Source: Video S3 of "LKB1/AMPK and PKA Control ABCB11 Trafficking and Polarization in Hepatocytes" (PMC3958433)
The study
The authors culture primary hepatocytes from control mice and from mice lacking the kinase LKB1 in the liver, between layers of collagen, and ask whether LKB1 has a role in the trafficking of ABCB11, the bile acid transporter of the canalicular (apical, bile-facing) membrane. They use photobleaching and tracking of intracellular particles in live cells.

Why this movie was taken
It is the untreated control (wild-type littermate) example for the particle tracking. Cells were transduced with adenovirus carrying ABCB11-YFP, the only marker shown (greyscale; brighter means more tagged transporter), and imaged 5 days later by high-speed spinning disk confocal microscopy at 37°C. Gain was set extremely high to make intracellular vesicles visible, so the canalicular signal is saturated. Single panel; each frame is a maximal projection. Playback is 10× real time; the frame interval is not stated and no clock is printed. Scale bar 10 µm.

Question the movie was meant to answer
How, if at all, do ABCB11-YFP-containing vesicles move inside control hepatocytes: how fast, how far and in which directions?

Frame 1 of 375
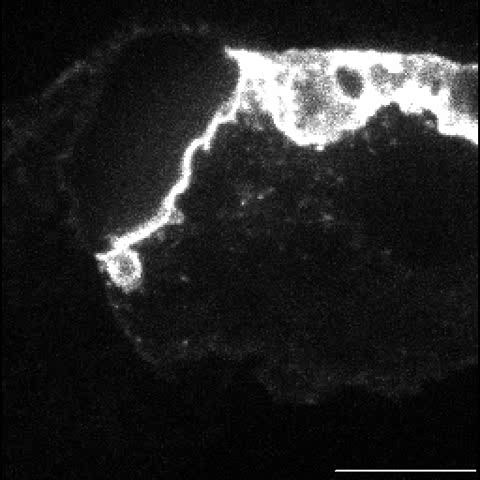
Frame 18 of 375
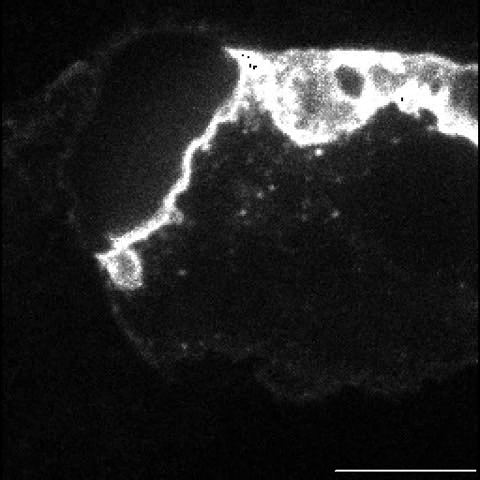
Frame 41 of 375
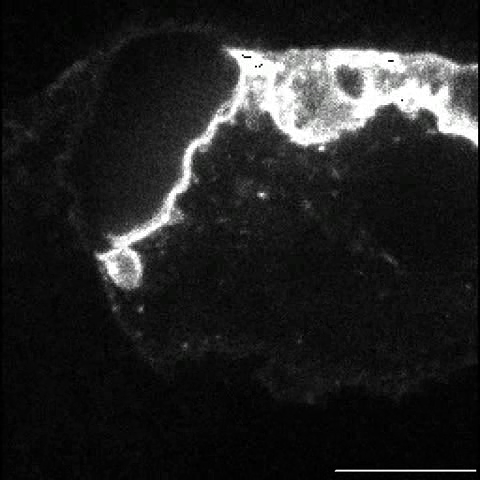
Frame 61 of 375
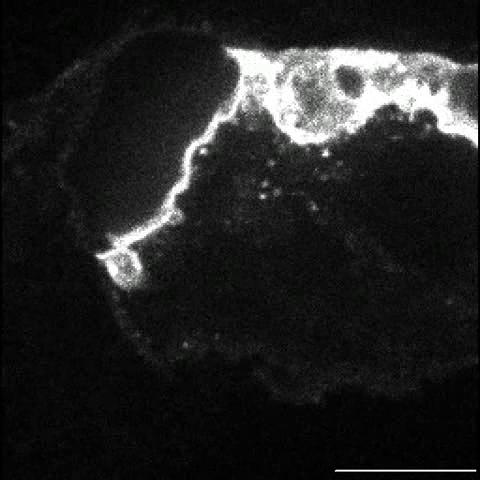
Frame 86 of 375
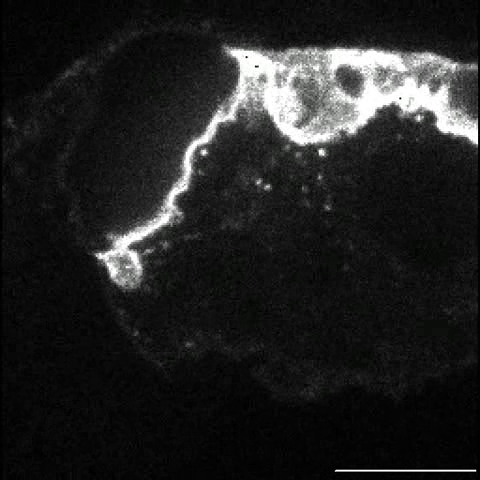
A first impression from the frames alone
The long-parked apical 'carrier' and the later tubule occupy the same site, so the parked carrier may be the bulb of an unresolved tubule. Seen: in frames 1-150 a bright ABCB11-YFP punctum hovers less than 1 µm from one part of the lumen edge, retreating and returning without fusing. The edge is drawn to a point close by at 139-146. A process grows within roughly half a micrometre of there at 276-316, reaching close to where the punctum had parked, and carries a similar bright bead at 321 and 332 that looks almost detached. At 342 it is visibly a process again. Inference: a bead that looks free in one picture and connected in another shows that the neck can fall below detection. The early punctum could therefore have been a bulb on a thin apical tubule, with its excursions being extension and recoil of the neck. Some of the 'tethered pool' would then still be continuous with the canalicular membrane, neither endocytosed nor awaiting fusion. A vesicle on an actin tether at a favoured site would look similar.

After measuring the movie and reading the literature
Parked carrier not shown to be a tubule
In one living mouse liver cell, a bright packet of bile-salt transporter hovers beside the bile-facing membrane and a beaded membrane finger later grows nearby, but no lasting link between the early packet and the membrane can be seen.

Whether the early carrier was continuous with the canalicular membrane cannot be tested here: there is no bleaching, luminal dye or electron microscopy of this site. The movie allows only a search for a visible neck, in one punctum and one process.

What is seen is mostly as reported. A bright ABCB11-YFP punctum was followed in 57 of 64 distinct images up to frame 158, never more than 0.95 µm from the lower lumen edge, retreating and returning. From frame 271 a thin process grows from the nearby edge. Its tip enters the punctum's former zone, and at 318-343 it carries a bead that looks detached in 2 of 11 images and joined in 9. "Same site" is too strong: bead and root lie 0.7-0.8 µm along the edge from the punctum's median position, with landmark drift below 0.4 px, and the cusp at 138-146 is 1.8 µm away.

The neck search went against the tubule. In 16 far images the mean excess was -2.4 ± 4.6 grey levels; artificial necks of 20, 40 and 80 were recovered as 15, 33 and 69. None of the 16 exceeded 40, against 3 of 6 for the late bead. Against my reading, 2 of 16 exceeded 20, the late bead's own neck scored -6 at frame 321, and only 2 late images remain when gaps are matched above 0.65 µm. A sustained neck like the young filament (39-80 at its clearest) is excluded; a neck below about 10-12 is not.

The reader missed one event. A punctum that is free at frames 283 and 286 is followed by a bead on the process at 288, and in that window no other bright free punctum was found since 168. Docking is possible but does not explain the later bead alone: the process began before it, protruding signal fell back at 291 and then grew without another bright arrival, and the punctum was dimmer than the late bead.

The best explanation is therefore a separate carrier held loosely near the membrane, beside a distinct apical process. The tether and the carrier's fate are inferred; saturation hides fusion. Neither of the 2 other time-lapse movies shows the sequence.

The paper plots pooled particle movements and does not describe this event in the passages and figures opened. Myosin Vb tethering of peripheral endosomes is the nearest known result; beaded apical tubules are known in fly embryos. What remains new is a description of one carrier and one process in one cell.

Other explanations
1. Early punctum is the bulb of an unresolved tubule (the reader's reading), about 12%. FOR: late bead looks detached in 2 of 11 images and joined in 9; the process tip enters the early zone; a faint neck is not excluded. AGAINST: average neck signal is zero within error over 16 far images; root offset 0.7-0.8 µm; cusp 1.8 µm away.
2. Punctum joined to the membrane out of plane, or proximity by chance, about 15%. FOR: dimming and recovery at f131-148 with little lateral shift suggests axial movement; other puncta visit this edge (f153-168, f346-373). AGAINST: frames are maximal projections, so a link inside the imaged depth should show. A link outside it is untested.
3. Compression, saturation or repeated frames, about 5%. Repeats were collapsed, and punctum and process persist over dozens of distinct images. Saturation hides any transfer of signal to the canaliculus.
SEPARATE QUESTION, origin of the late bead: docking of an incoming carrier (f283-288) is possible, 1 event. FOR: in the window searched, no other bright free punctum (smoothed peak >=180) appears between f168 and f283, so a chance visitor is unlikely. AGAINST: the process exists from f271, before the arrival; the signal rise at f286-288 includes the punctum itself, since it lies inside the measuring window; signal falls back to 10.9k at f291, then grows to 16-19k with no further bright arrival detected; incoming half-disk signal 3.0-3.6k is below the late bead's 5.0-5.2k at f321/331, both clipped. So the later bead is not explained by that carrier alone.

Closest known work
Nearest opened: PMC2533098 (passages), myosin Vb as a dynamic tether of peripheral endosomes in HeLa cells. Same: a carrier retained at the periphery by a motor that the source paper links to ABCB11 recycling. Differs: transferrin cargo, non-polarised cells. Left as new: only a description of one carrier wandering up to 0.95 µm beside a hepatocyte canaliculus, and of one transient beaded process near it.
PMC3958433 (opened): same movie; vesicle delivery and rab11a-myosin Vb cycling; not this event.
PMC3753550 (opened, passages): tubular apical invaginations in Drosophila, with basal varicosities joined by constrictions in EM; same geometry as the reader's proposal, different animal and marker.
PMC6277416 (opened, passages): exocyst tethering before fusion in mammary epithelial cells.
PMC9930133, PMC10481669 (search summaries only): hepatocyte apical bulkheads crossing the lumen, a different extension.

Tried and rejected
A first tracker wandered to dim neighbours and was discarded. A neck score without bead blur was replaced by the two-blur model. Drift was rejected as the cause of the site offset. My first report gave the f283-288 arrival as the ordinary source of the bead and as support for the main reading; after a check and a re-reading of checks this is withdrawn to one possible event. The f343-346 collapse and the punctum's end (about f163) cannot be assigned to fusion, retraction or scission because the edge is saturated. Eight literature searches found no report of this event; only open papers are covered.

